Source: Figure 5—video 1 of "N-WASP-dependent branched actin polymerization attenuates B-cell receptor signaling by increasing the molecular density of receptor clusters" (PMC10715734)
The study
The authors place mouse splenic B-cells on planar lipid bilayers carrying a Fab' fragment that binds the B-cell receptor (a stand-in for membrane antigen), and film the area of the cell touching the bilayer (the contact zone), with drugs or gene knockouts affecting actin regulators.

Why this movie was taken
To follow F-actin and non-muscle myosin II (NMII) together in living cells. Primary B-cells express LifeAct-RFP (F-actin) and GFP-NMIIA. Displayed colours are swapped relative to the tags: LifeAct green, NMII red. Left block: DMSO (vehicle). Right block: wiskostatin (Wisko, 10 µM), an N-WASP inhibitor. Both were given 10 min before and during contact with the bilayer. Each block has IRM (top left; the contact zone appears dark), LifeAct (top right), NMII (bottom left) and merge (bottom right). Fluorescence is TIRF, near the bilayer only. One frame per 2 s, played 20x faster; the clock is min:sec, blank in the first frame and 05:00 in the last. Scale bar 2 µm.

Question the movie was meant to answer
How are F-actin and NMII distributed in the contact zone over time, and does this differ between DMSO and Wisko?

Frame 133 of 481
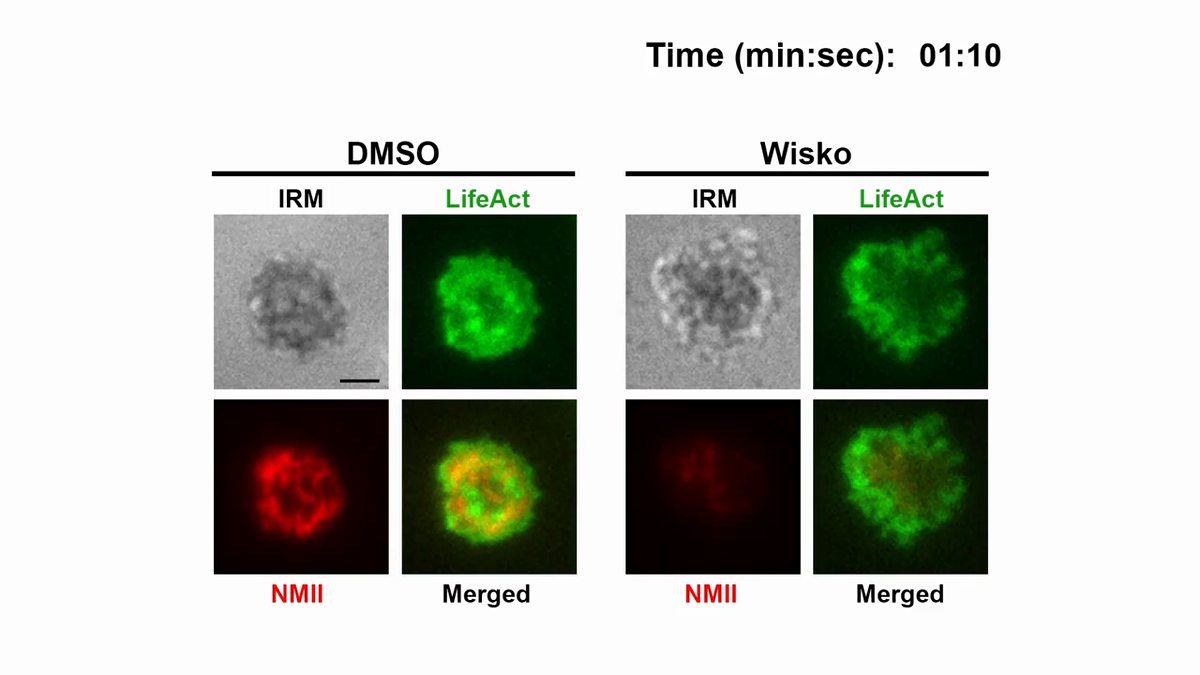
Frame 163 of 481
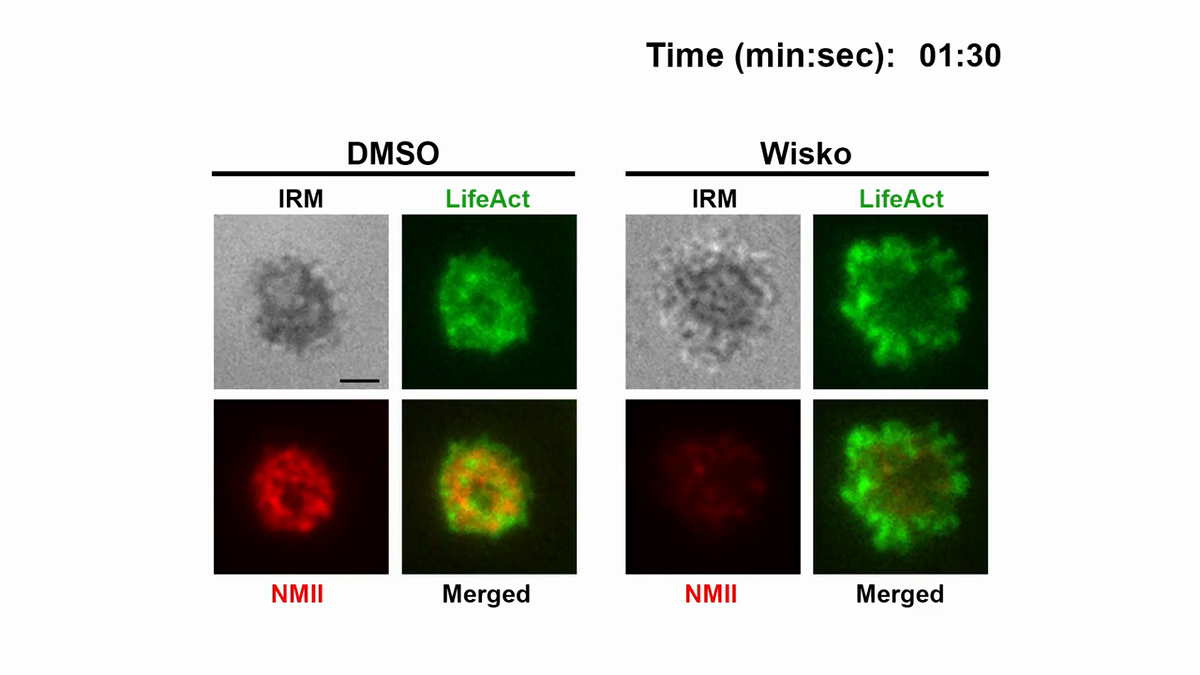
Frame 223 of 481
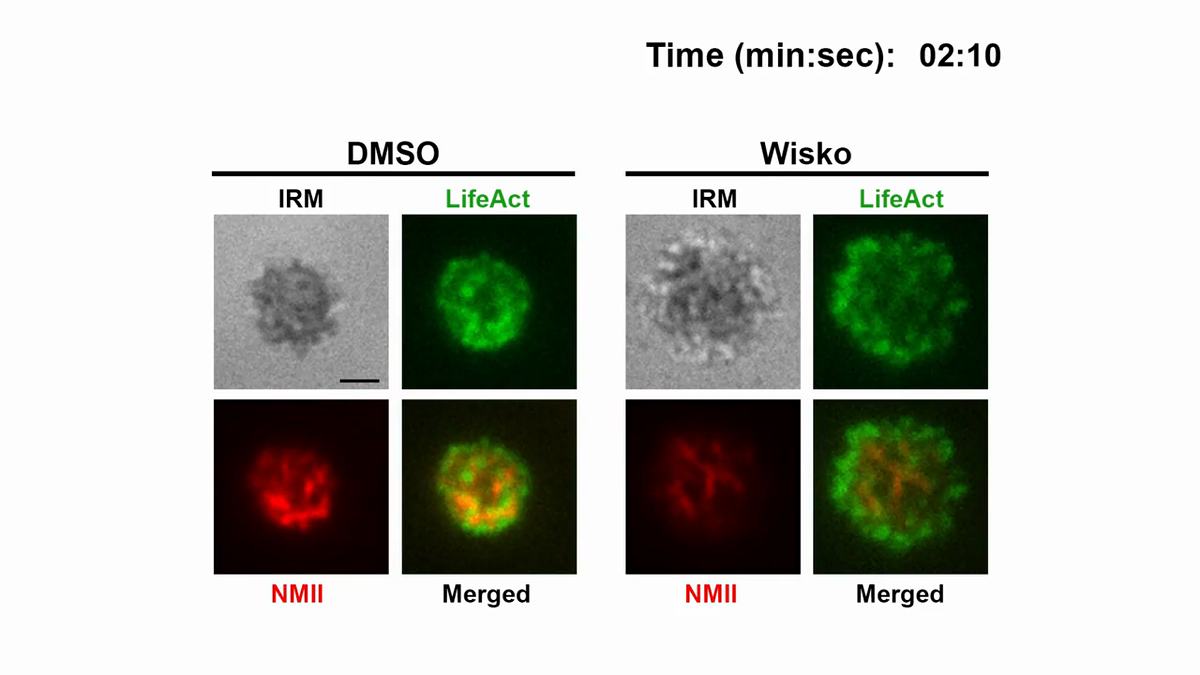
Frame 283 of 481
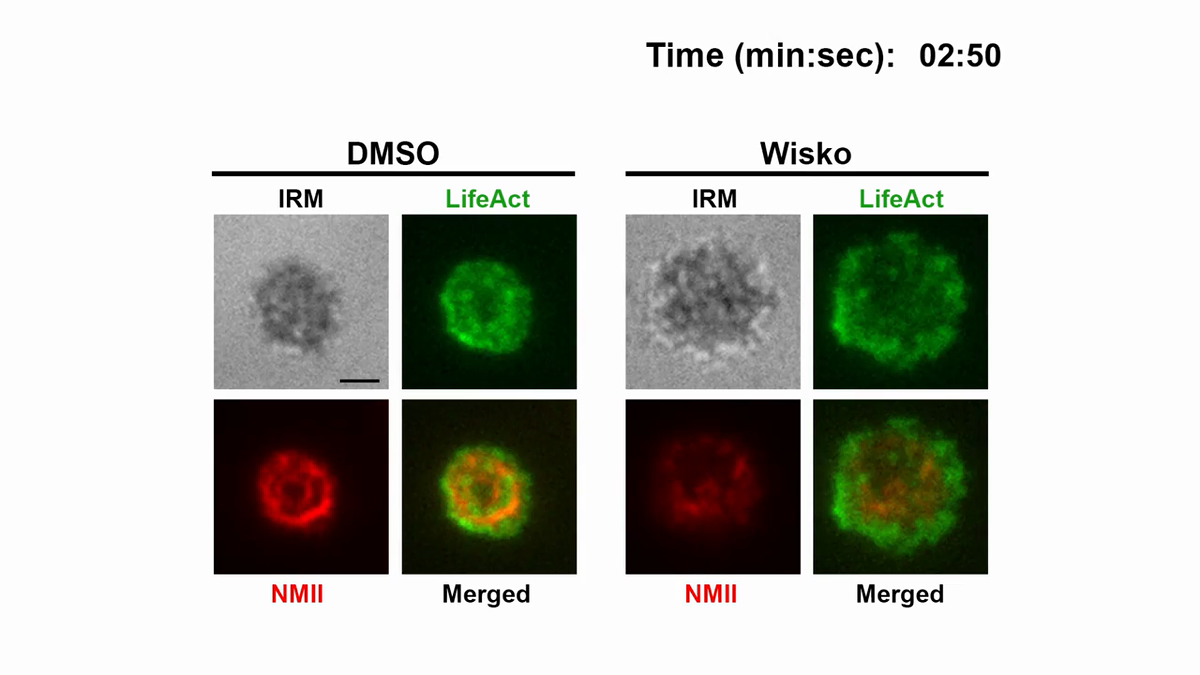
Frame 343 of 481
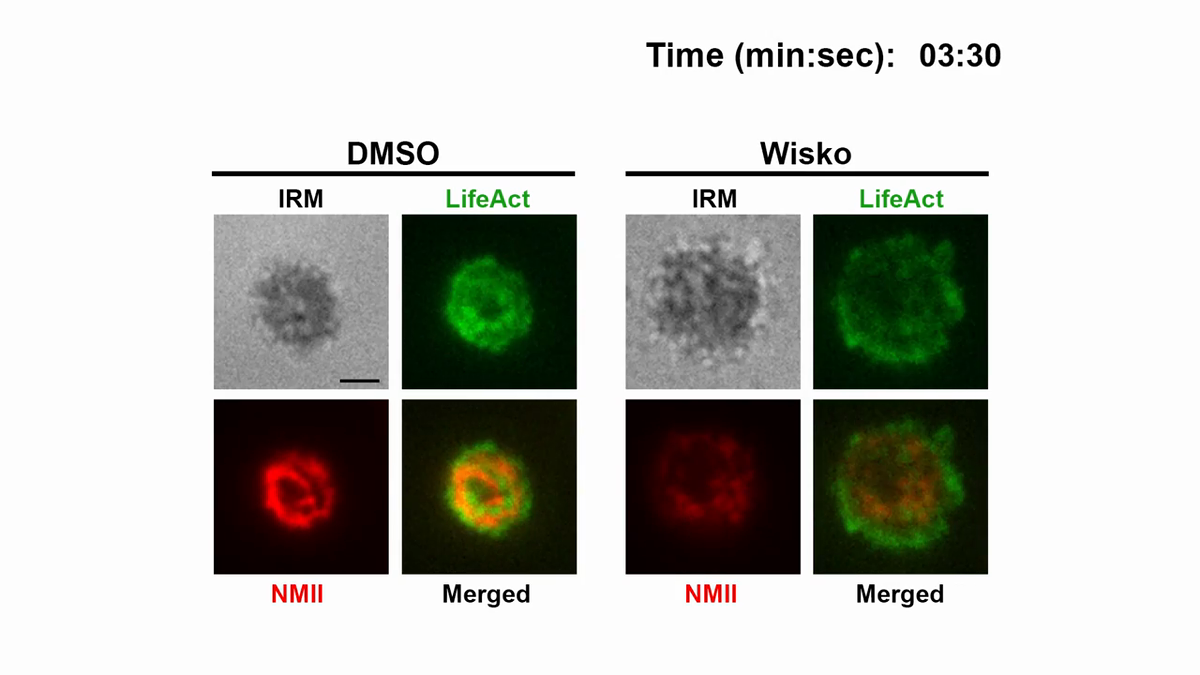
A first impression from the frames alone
The wiskostatin contact has two zones: a dark IRM core with most of the NMIIA, and a bright, mottled IRM rim under the actin border. From about 1:10 to 5:00 the wiskostatin cell shows a dark centre surrounded by a bright, granular IRM rim that the DMSO cell largely lacks. The LifeAct border extends into this rim, while NMIIA stays mostly over the dark core. The rim may be a rippling, loosely attached lamella. The actin outline would then overstate the close contact, and the core might change in area differently from the footprint. Loose attachment could explain why myosin fails to draw in the edge, as an alternative to missing actin linkage. IRM brightness is not a unique measure of height, so this is inference.

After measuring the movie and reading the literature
One drugged B cell keeps a fringed edge
The wiskostatin-treated B cell in this movie keeps a bright, uneven rim around its closely attached centre, but this is 1 of 2 filmed wiskostatin cells, and four other inhibited or knockout cells also failed to shrink without such a rim.

Membrane height was not measured, and two wiskostatin cells cannot show a drug effect; what follows is limited by both.

The two zones are real in this cell. Its dark IRM core ends 0.8-0.9 µm inside the LifeAct outline, against 0.2 µm in the DMSO cell. The zone between is a mottle of bright and dark patches. About 12% of the band outside the core is clearly brighter than background, against 1% in DMSO. NMIIA is about twice as intense over the core, with 60-74% of its signal there. It declines gradually, however, its edge lies slightly outside the core, and the DMSO cell also has a myosin-poor border.

The interpretation fares worse. The core does not contract behind the actin outline: it grows from about 5 to 21 µm² and then levels off, and the paper takes contact area from IRM anyway. Nor does the rim repeat. Of 9 distinct cells in the other movies, none has a late rim, including the other wiskostatin cell (0.014) and the N-WASP knockout (0.007). By my dark-core measure, 4 of 5 inhibited or knockout cells that did not contract had no rim. A rim is thus not required for failed contraction. This measure is insensitive: it found contraction in 4 of 6 control or WKO cells, missing the Figure 1 DMSO and Flox cells. A rim could still matter in this one cell. Myosin-edge movements follow the core edge weakly (r 0.22), no better than in DMSO (0.34), and rippling is unproven.

Bright edge patches are a normal, brief feature of spreading. They appear at 0:30 and fade in the paper's own untreated cell (Figure 1-supplement 1), and scores are higher early than late in 8 of 10 other cells. I therefore infer a long-lasting spreading-type edge, at about 45%. Two results count against a simple delay: this cell's score rises after the early window, and the rim remains after core growth stops. Ordinary cell or preparation variation is nearly as likely; bright borders occur in fixed DMSO and wiskostatin cells alike.

The source paper shows the lamellipodium-outside, myosin-inside layout (Figure 5D), and an outer actin rim is established for B-cell synapses (PMC9142150). No passage I read mentions the IRM rim. What remains new is an atypical IRM edge in 1 of 2 wiskostatin cells. Scoring rim width in the authors' raw IRM data for about 25 cells per condition, with multi-wavelength IRM for height, would settle whether the drug makes it common.

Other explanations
1. Cell or preparation variation unrelated to the drug (dual-reporter cell, bilayer debris, IRM focus), about 35%. For: the other Wisko cell and cNKO lack the rim; borders with bright edges are seen in a fixed DMSO and a fixed Wisko 7 min cell and fringes in WKO cells. Against focus error alone: the core is as dark as in DMSO (65 v 66), and IRM core and LifeAct edges separate.
2. Loose rim stops myosin drawing in the edge, about 5%. Against as a requirement: 4 of 5 inhibited or knockout cells that did not contract by my dark-core measure (CK666 before, CK666 after, Wisko, cNKO) had no late rim (0.001-0.012); only the main Wisko cell had it. Limit: the same measure detected contraction in 4 of 6 control or WKO cells (CK689, WT, WKO, main DMSO) and missed the Figure 1 DMSO and Flox cells, so it is insensitive and does not reproduce the authors' classification. It could still act in this one cell; no adhesion or force test exists.
3. Wiskostatin weakens edge apposition in some cells, about 10%: 1 of 2 cells.
4. Optical effect, about 5% alone: IRM is periodic in height and affected by lamella thickness; a thin close rim could look bright. Not excluded.
Myosin locked to the core border: NMIIA edge against core edge r 0.22, against actin 0.10 (rotation-null SD 0.08, 0.06); DMSO 0.34 and 0.32. Not special to the drug.

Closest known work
PMC10715734 (opened): nearest; same movie, with non-contraction, lower NMII and lamellipodium ahead of NMIIA. Left as new: only the broad IRM rim in 1 of 2 Wisko cells.
PMC9142150 (opened): B cells have a dynamic outer actin rim (dSMAC), and actomyosin arcs inside it when ICAM-1 is present; same layout, no IRM or wiskostatin result in passages returned.
PMC3818172 (opened): N-WASP loss gives larger contact area and late contraction by IRM; area, not zones, in passages read.
PMC9047714 (opened): NMIIA ring during contraction, delayed contraction on NMIIA loss; no IRM rim in passages read.
PMC7281675 (opened): IRM of platelet spreading; parallel in method only.
PMC4361759 (not opened, abstract): transverse membrane motion in T lymphocytes.

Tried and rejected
Actin outline hiding core contraction: rejected in this cell, core grows then levels off. Myosin edge locked to core edge: weak, not special to the drug. Rippling: not distinguished from DMSO rim. Scale error: bars differ between movies, so the score was repeated in units of core radius with the same result. Positive control for the rim score: early values reach at least 0.05 in 5 of the 9 Figure 1 cells (0.053-0.088), the other 4 being 0.015-0.045. Dark-core contraction test: insensitive (4 of 6 expected contractions found). Repeated frames: subsampled. Searches 26-28, 30, 31, 37, 38 showed no wiskostatin rim report; titles and abstracts only.

